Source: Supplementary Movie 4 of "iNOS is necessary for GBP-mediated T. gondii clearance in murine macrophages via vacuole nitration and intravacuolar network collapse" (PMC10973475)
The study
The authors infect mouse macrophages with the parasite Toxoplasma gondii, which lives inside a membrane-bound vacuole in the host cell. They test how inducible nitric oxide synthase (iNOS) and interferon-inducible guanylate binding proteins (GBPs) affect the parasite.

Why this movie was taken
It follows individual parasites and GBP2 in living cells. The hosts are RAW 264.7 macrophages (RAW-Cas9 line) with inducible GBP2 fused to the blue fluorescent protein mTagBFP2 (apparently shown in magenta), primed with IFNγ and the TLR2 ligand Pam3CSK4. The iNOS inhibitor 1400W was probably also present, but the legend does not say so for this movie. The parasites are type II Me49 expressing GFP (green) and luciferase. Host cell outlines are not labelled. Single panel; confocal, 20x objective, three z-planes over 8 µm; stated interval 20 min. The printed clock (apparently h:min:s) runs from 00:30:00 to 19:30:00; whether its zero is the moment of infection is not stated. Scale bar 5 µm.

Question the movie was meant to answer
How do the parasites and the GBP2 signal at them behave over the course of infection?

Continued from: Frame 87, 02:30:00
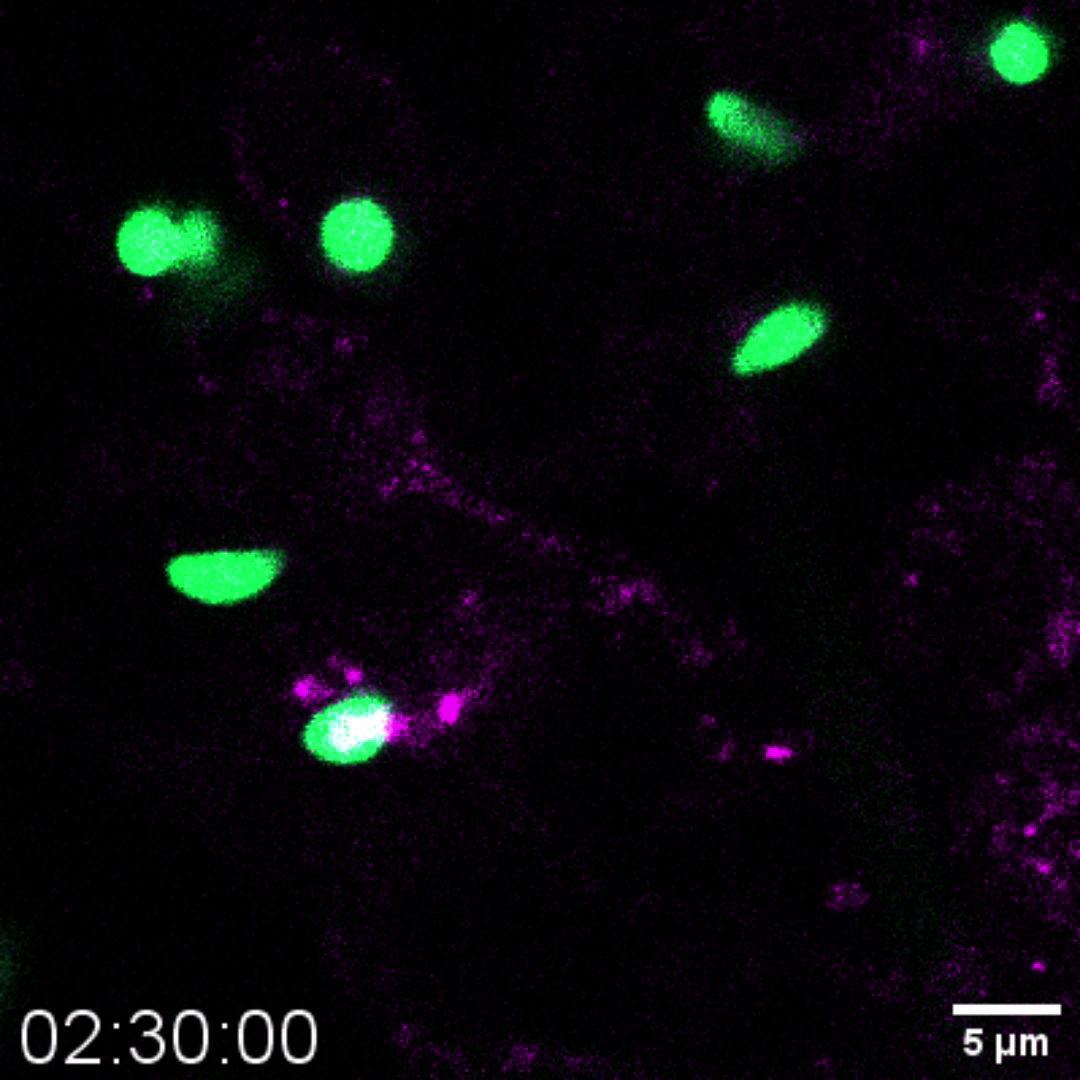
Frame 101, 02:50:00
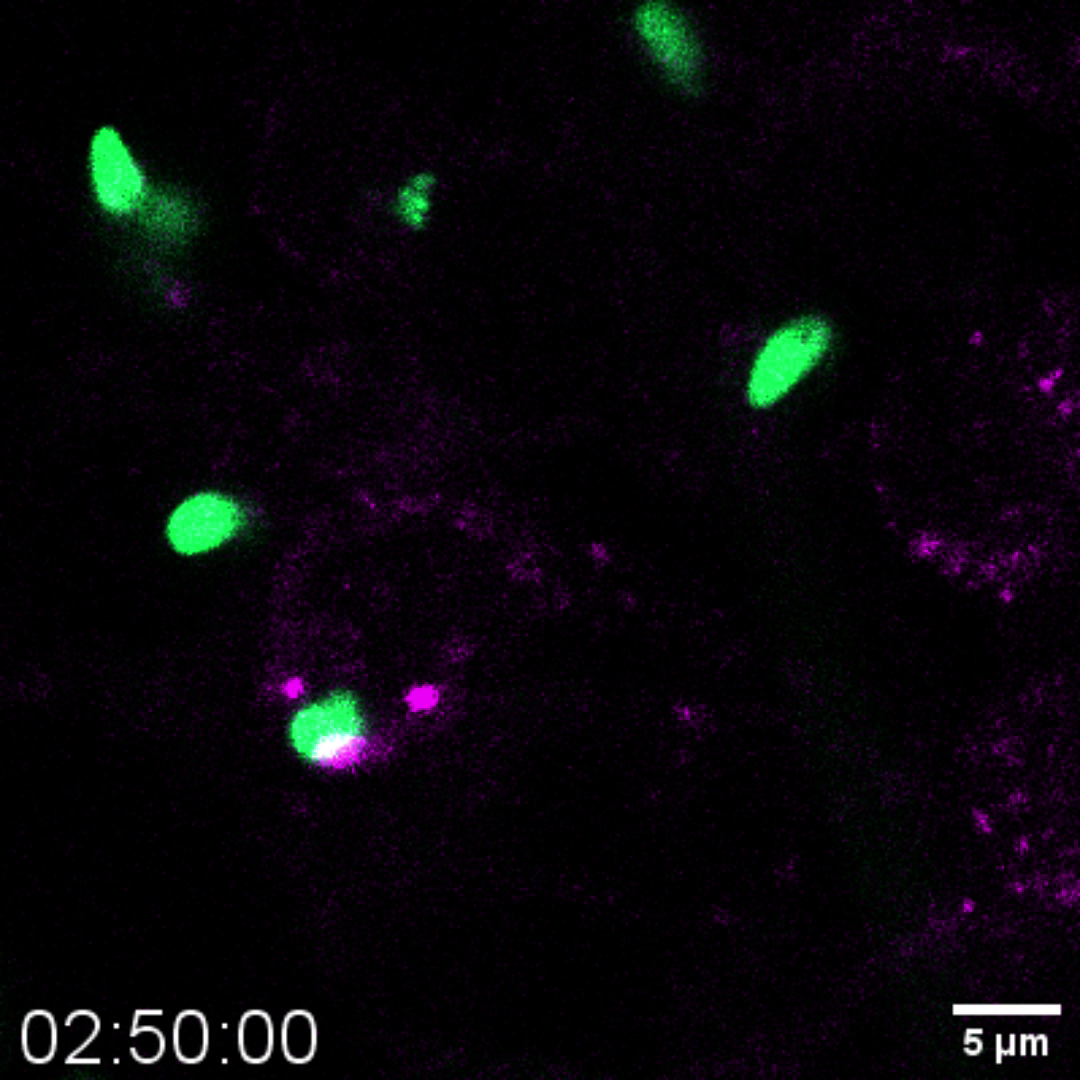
The macrophage still holds GBP2 against its target, now as a cap on the parasite's lower right edge, leaving most of the GFP-filled body clear. The overlap across its centre at 02:30 was therefore more likely a membrane cap seen above or below the parasite than GBP2 inside it. GBP2 clumps persist on either side, perhaps on vacuole-derived or other host membranes. The parasite keeps strong GFP after about two hours of contact, so a plasma membrane breach remains unsupported.

A different parasite may have been lost. Near where a round, uncoated neighbour shone evenly, only a small, granular GFP remnant lies. Its sharp grains resemble fragments more than a defocused cell, so lysis and degradation are possible, without an obvious GBP2 coat beforehand. With a 20-minute gap, the round parasite could instead have moved away, leaving a tip of another in focus. The other parasites mostly turned or shifted; the upper-right round one is no longer visible.

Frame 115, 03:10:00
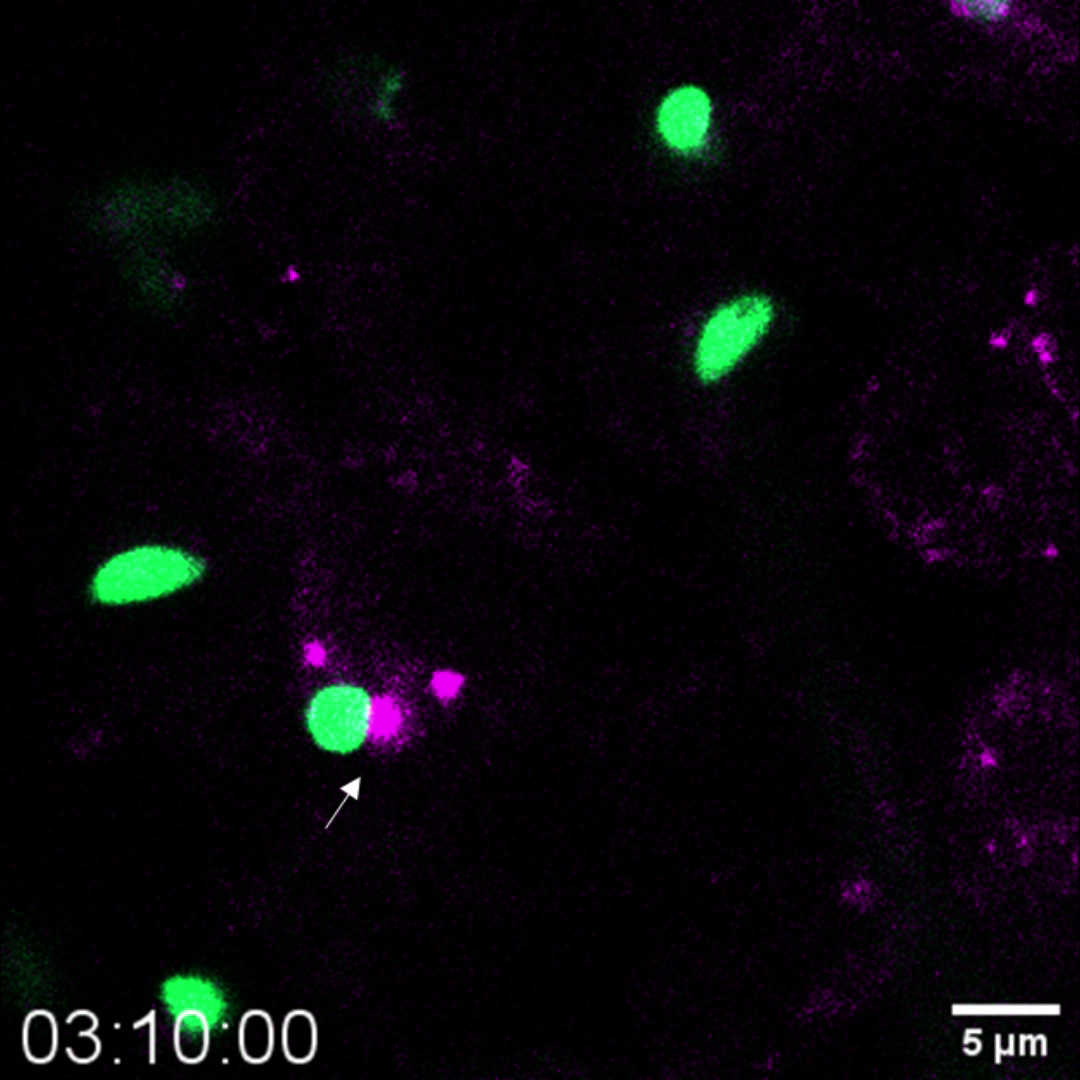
The macrophage keeps GBP2 on one pole of the parasite the authors now mark with an arrow. The dense patch has moved from its lower right edge to its right side, lying almost wholly beside the GFP and meeting it along a thin line. This further weakens the idea of GBP2 inside the parasite. It fits a cap on vacuole membrane or an adjoining GFP-negative body, conceivably the lost partner, though nothing shows that it died. The two flanking clumps shifted roughly together with the parasite, so all probably share one host cell. The parasite is round again, but its GFP is bright, even and sharply bounded, so cytosol leakage remains unsupported.

At the top right edge, a dim GFP-positive body overlaps GBP2, possibly a second targeted parasite, but it is cut off by the field. The granular remnant has gone from its place; a faint GFP strand a few micrometres away may be what is left of it, or another parasite out of focus. The left-hand parasite remains intact and uncoated.

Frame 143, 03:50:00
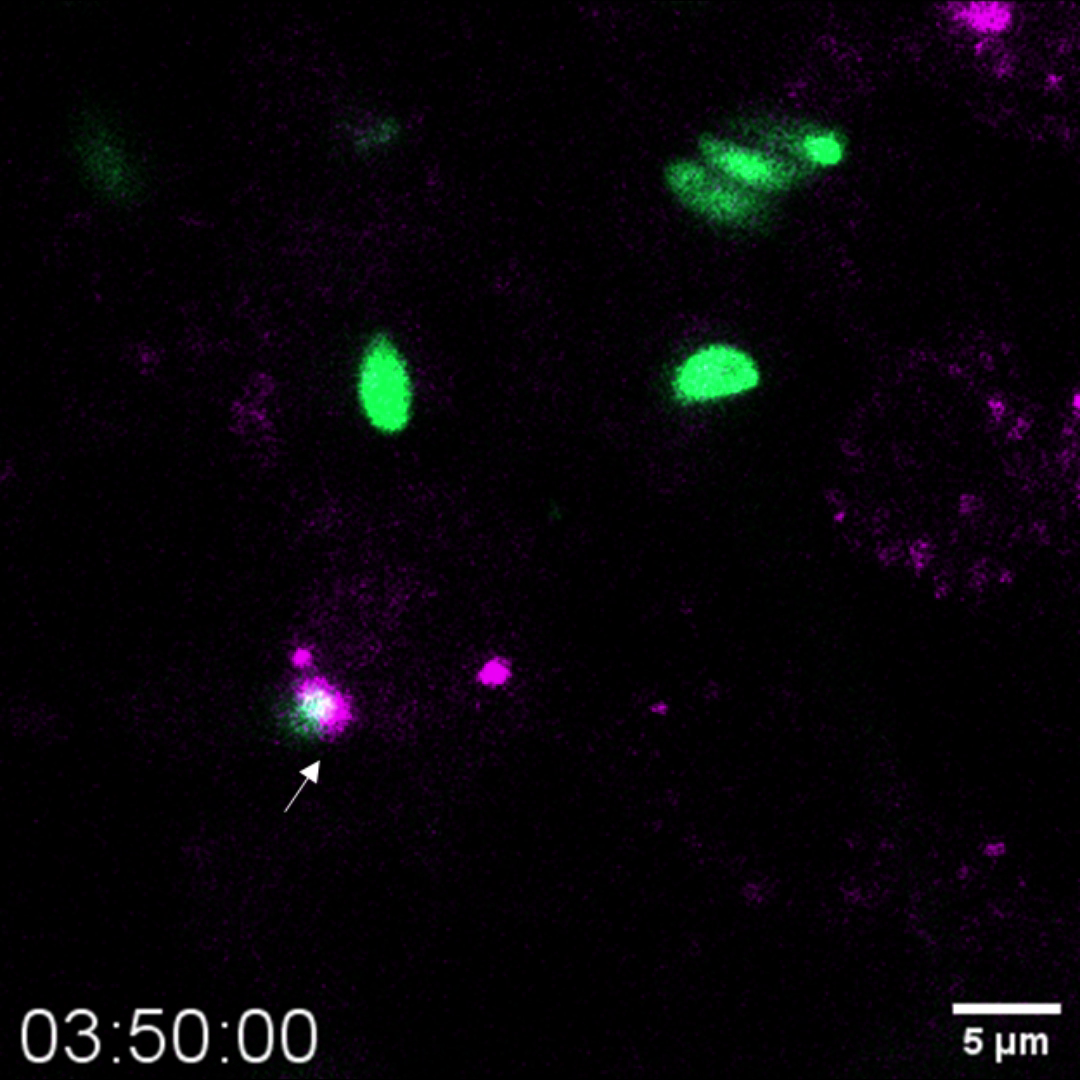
The macrophage keeps dense GBP2 pressed on its target, whose GFP has nearly dropped from view. The arrowed parasite was bright and sharply bounded at 03:30, with GBP2 beside it; at 03:50 only a small, dim, diffuse GFP signal remains, largely overlapped by GBP2. A breach could leak parasite cytosol within 20 minutes, so lysis cannot be excluded. However, a parasite killed in a companion movie of this study was almost enclosed by GBP2 and then lost all visible GFP as GBP2 filled its body. Here a blurred GFP signal persists beside a partial cap, and uncoated neighbours also dim and brighten, so tilting or rolling out of focus is likelier.

The right-hand clump has moved from about 3 to 8 µm from the parasite's GBP2 patch, so it is probably not on the same vacuole. Three adjoining, uncoated GFP bodies at upper right appeared too quickly to be division; they probably moved or turned into focus. Another uncoated parasite, probably the left-hand one after relocating, stays bright.

At the top right edge, where a dim GFP-positive body overlapped GBP2 at 03:10, a dense GBP2 body at least 3 µm long now lies without GFP. It could be a second target that has been killed, but nothing was visible there at 03:30 and the field edge cuts it, so the link is uncertain.

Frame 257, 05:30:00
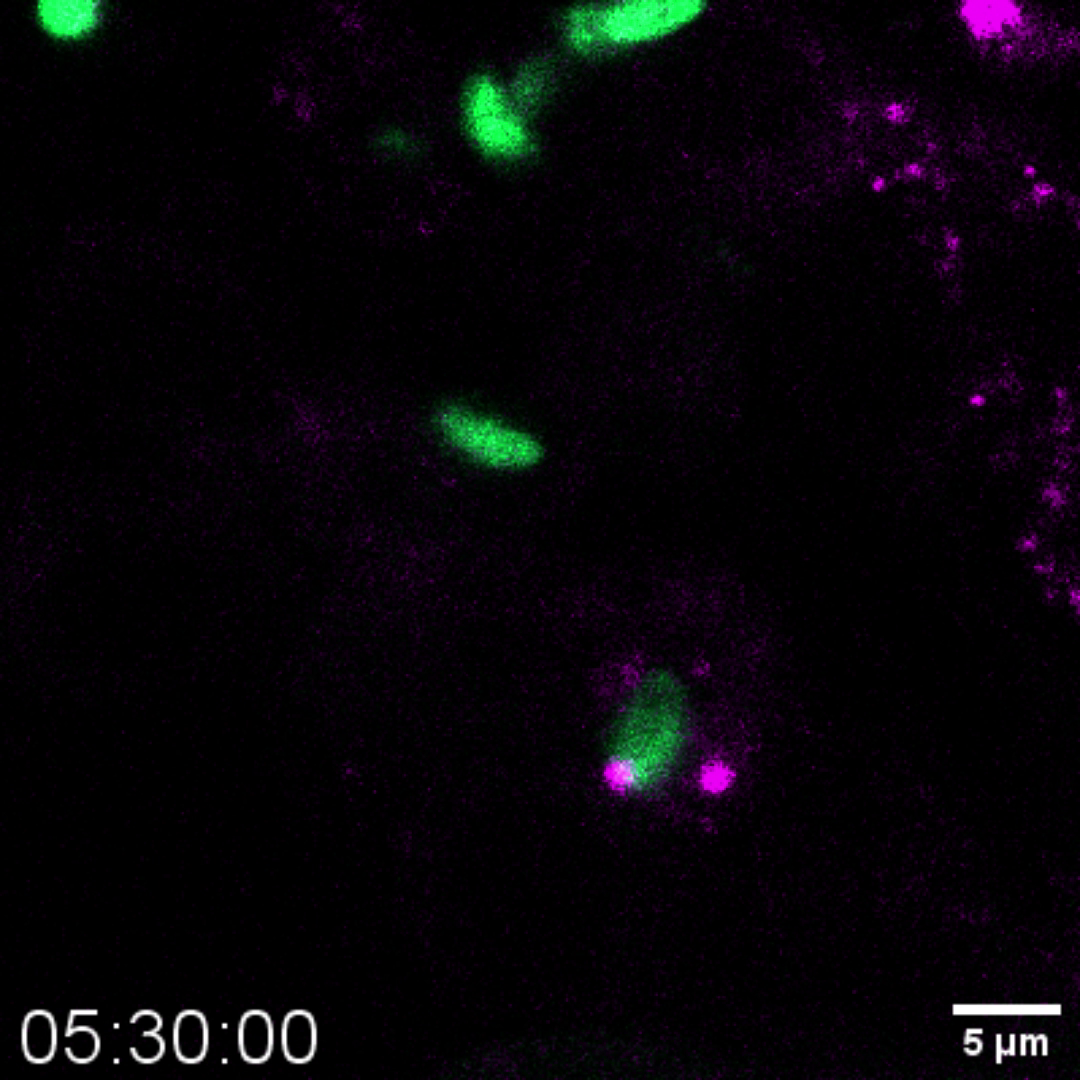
The target keeps its GFP while its GBP2 comes away. By 04:30 a bright, sharply bounded, GFP-filled parasite is at the arrow, so the dim signal at 03:50 and 04:10 was most likely tilt or focus, although a 20-minute gap leaves a small chance of a swap with a neighbour.

The dense GBP2 cap broke into adjoining clumps by 04:10, and by 04:30 these lay mostly beside the parasite; the authors label this "Shed". Probably GBP2-bearing vacuole membrane pinched off, or the parasite slipped out of a ruptured vacuole and left it behind; neither membrane is labelled.

Separation is not complete: at 05:30 one clump overlaps the parasite's lower end and another sits about 3 µm away. Parasite, clumps and diffuse GBP2 travelled about 16 µm together from 04:30, so they probably share one motile host. The parasite's GFP dimmed, recovered and dimmed again with its oval shape kept, which suggests focus rather than leakage. Uncoated neighbours still show neither GBP2 enrichment nor clear division.

At the top right edge the dense GBP2 body stays compact, about 3 µm long and without GFP, in most frames through 05:30. That suits a killed, GBP2-filled parasite, but a GBP2 aggregate could look the same.

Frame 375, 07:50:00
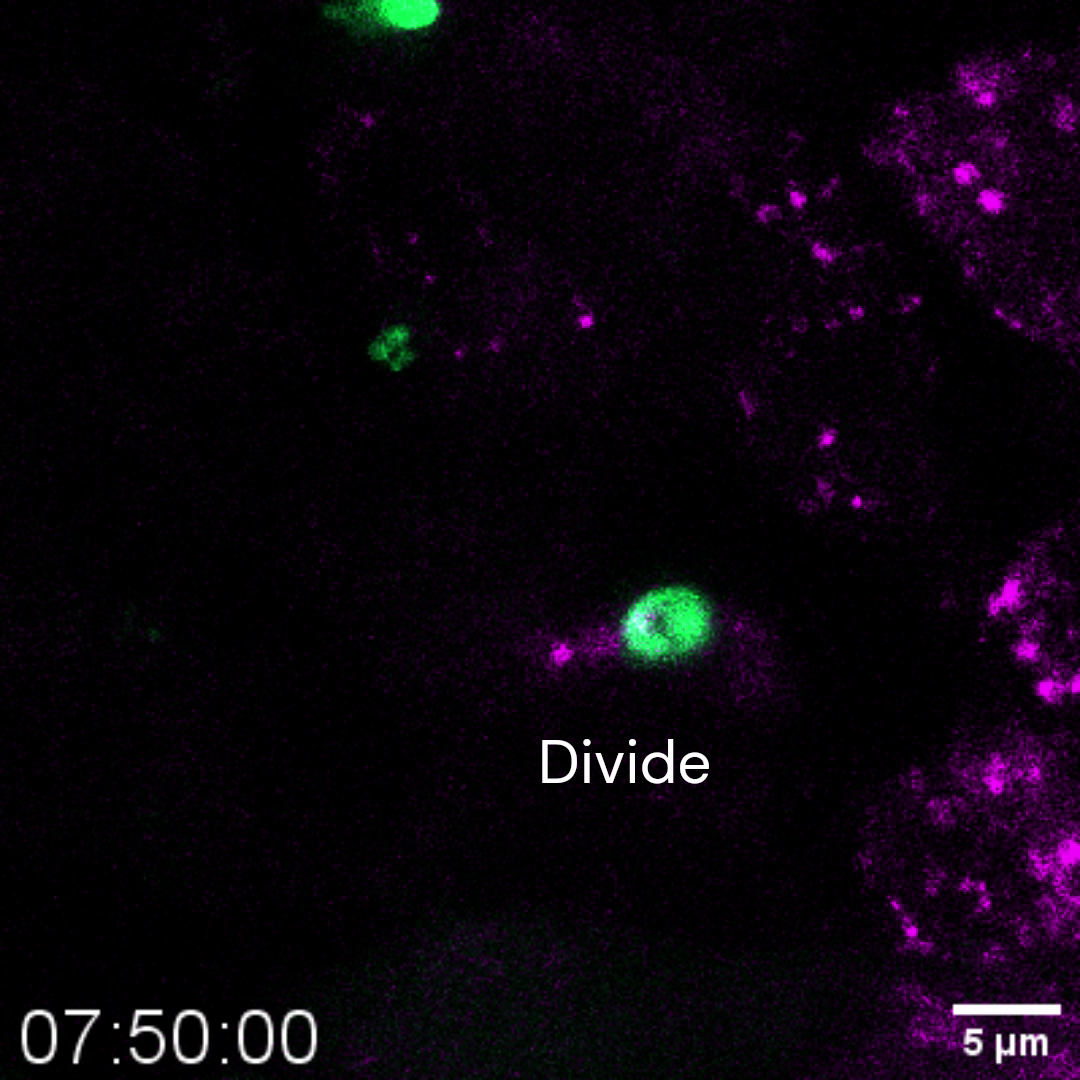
The parasite that shed its GBP2 keeps its GFP, but it is not yet free of GBP2. At 05:50 the clumps lie clear of it. By 06:30 GBP2 again overlaps nearly a third of its area, in patches on its right side and opposite lower edge, almost as bright on average as the cap at 02:10. Weaker overlap remains at 06:50 and 07:10; by 07:30 the puncta lie beside it again. GBP2 may have reloaded briefly onto vacuole membrane, or the parasite may have turned against clumps in the same host.

At 07:30 a dark notch splits its bright GFP into two lobes, and by 07:50 GFP surrounds a small dark centre. The authors label this "Divide". In other work, tachyzoites build two daughters inside the mother (PMC11288415), so the notch may lie between forming buds, though a nucleus or vacuole excluding GFP could look similar. Two separate daughters are not yet visible. Identity is less secure than the label implies: an uncoated parasite lay alongside at 06:10, touched it at 06:50 and is not separately visible at 07:10, so stacked or swapped parasites remain possible.

Elsewhere, the GFP remnant first seen at 02:50 has stayed traceable in steps of about 5 µm or less. It is now lobed, about 2 µm across and lies among host GBP2 puncta: probably degraded parasite, perhaps the round uncoated one last seen at 02:30. The dense GBP2 body at top right leaves view after 05:50.

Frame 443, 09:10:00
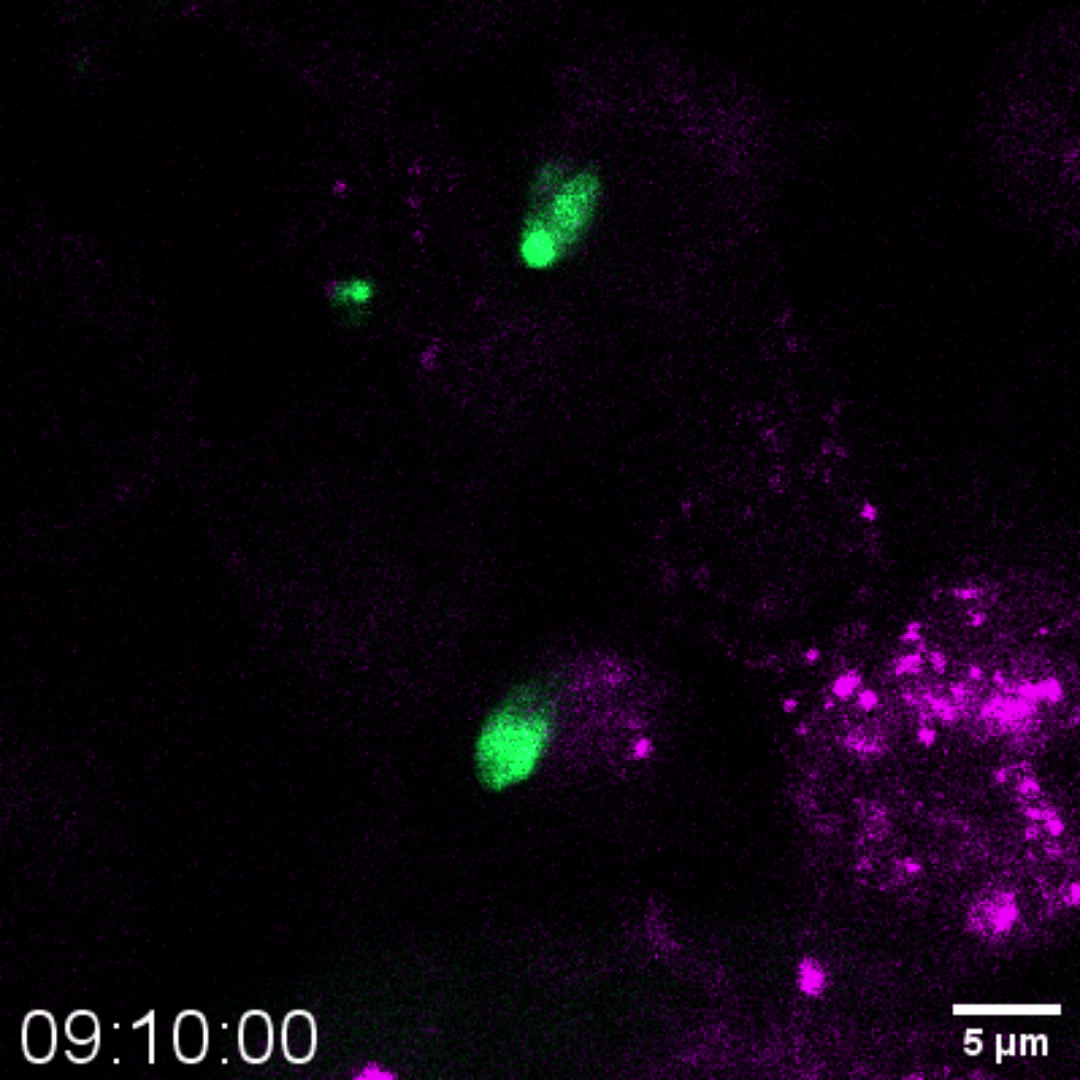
The parasite labelled "Divide" remains intact, but this interval does not yet confirm division. The dark centre I offered as a possible sign of budding is gone by 08:10 and does not return, so that reading is weaker. The parasite dims through 08:50 and brightens again by 09:10, more like tilt or focus than leakage. Its dim extension at 09:10 could be a second, defocused daughter or simply its own tilted end.

The host's GBP2 touches the parasite's edge at 08:10, then lies mostly in the adjoining cytoplasm; by 09:10 the main remaining punctum is about 6 µm away. The macrophage builds no new coat in this interval, although the overlap from 06:30 to 07:10 shows that contact can recur after shedding.

An uncoated upper parasite develops a constriction by 08:50 and a bright, round end by 09:10: possibly two parasites, or one bent. The small GFP remnant persists, now more compact. Neighbouring macrophages hold many GBP2 puncta without visible parasites, so puncta alone do not mark targeting.

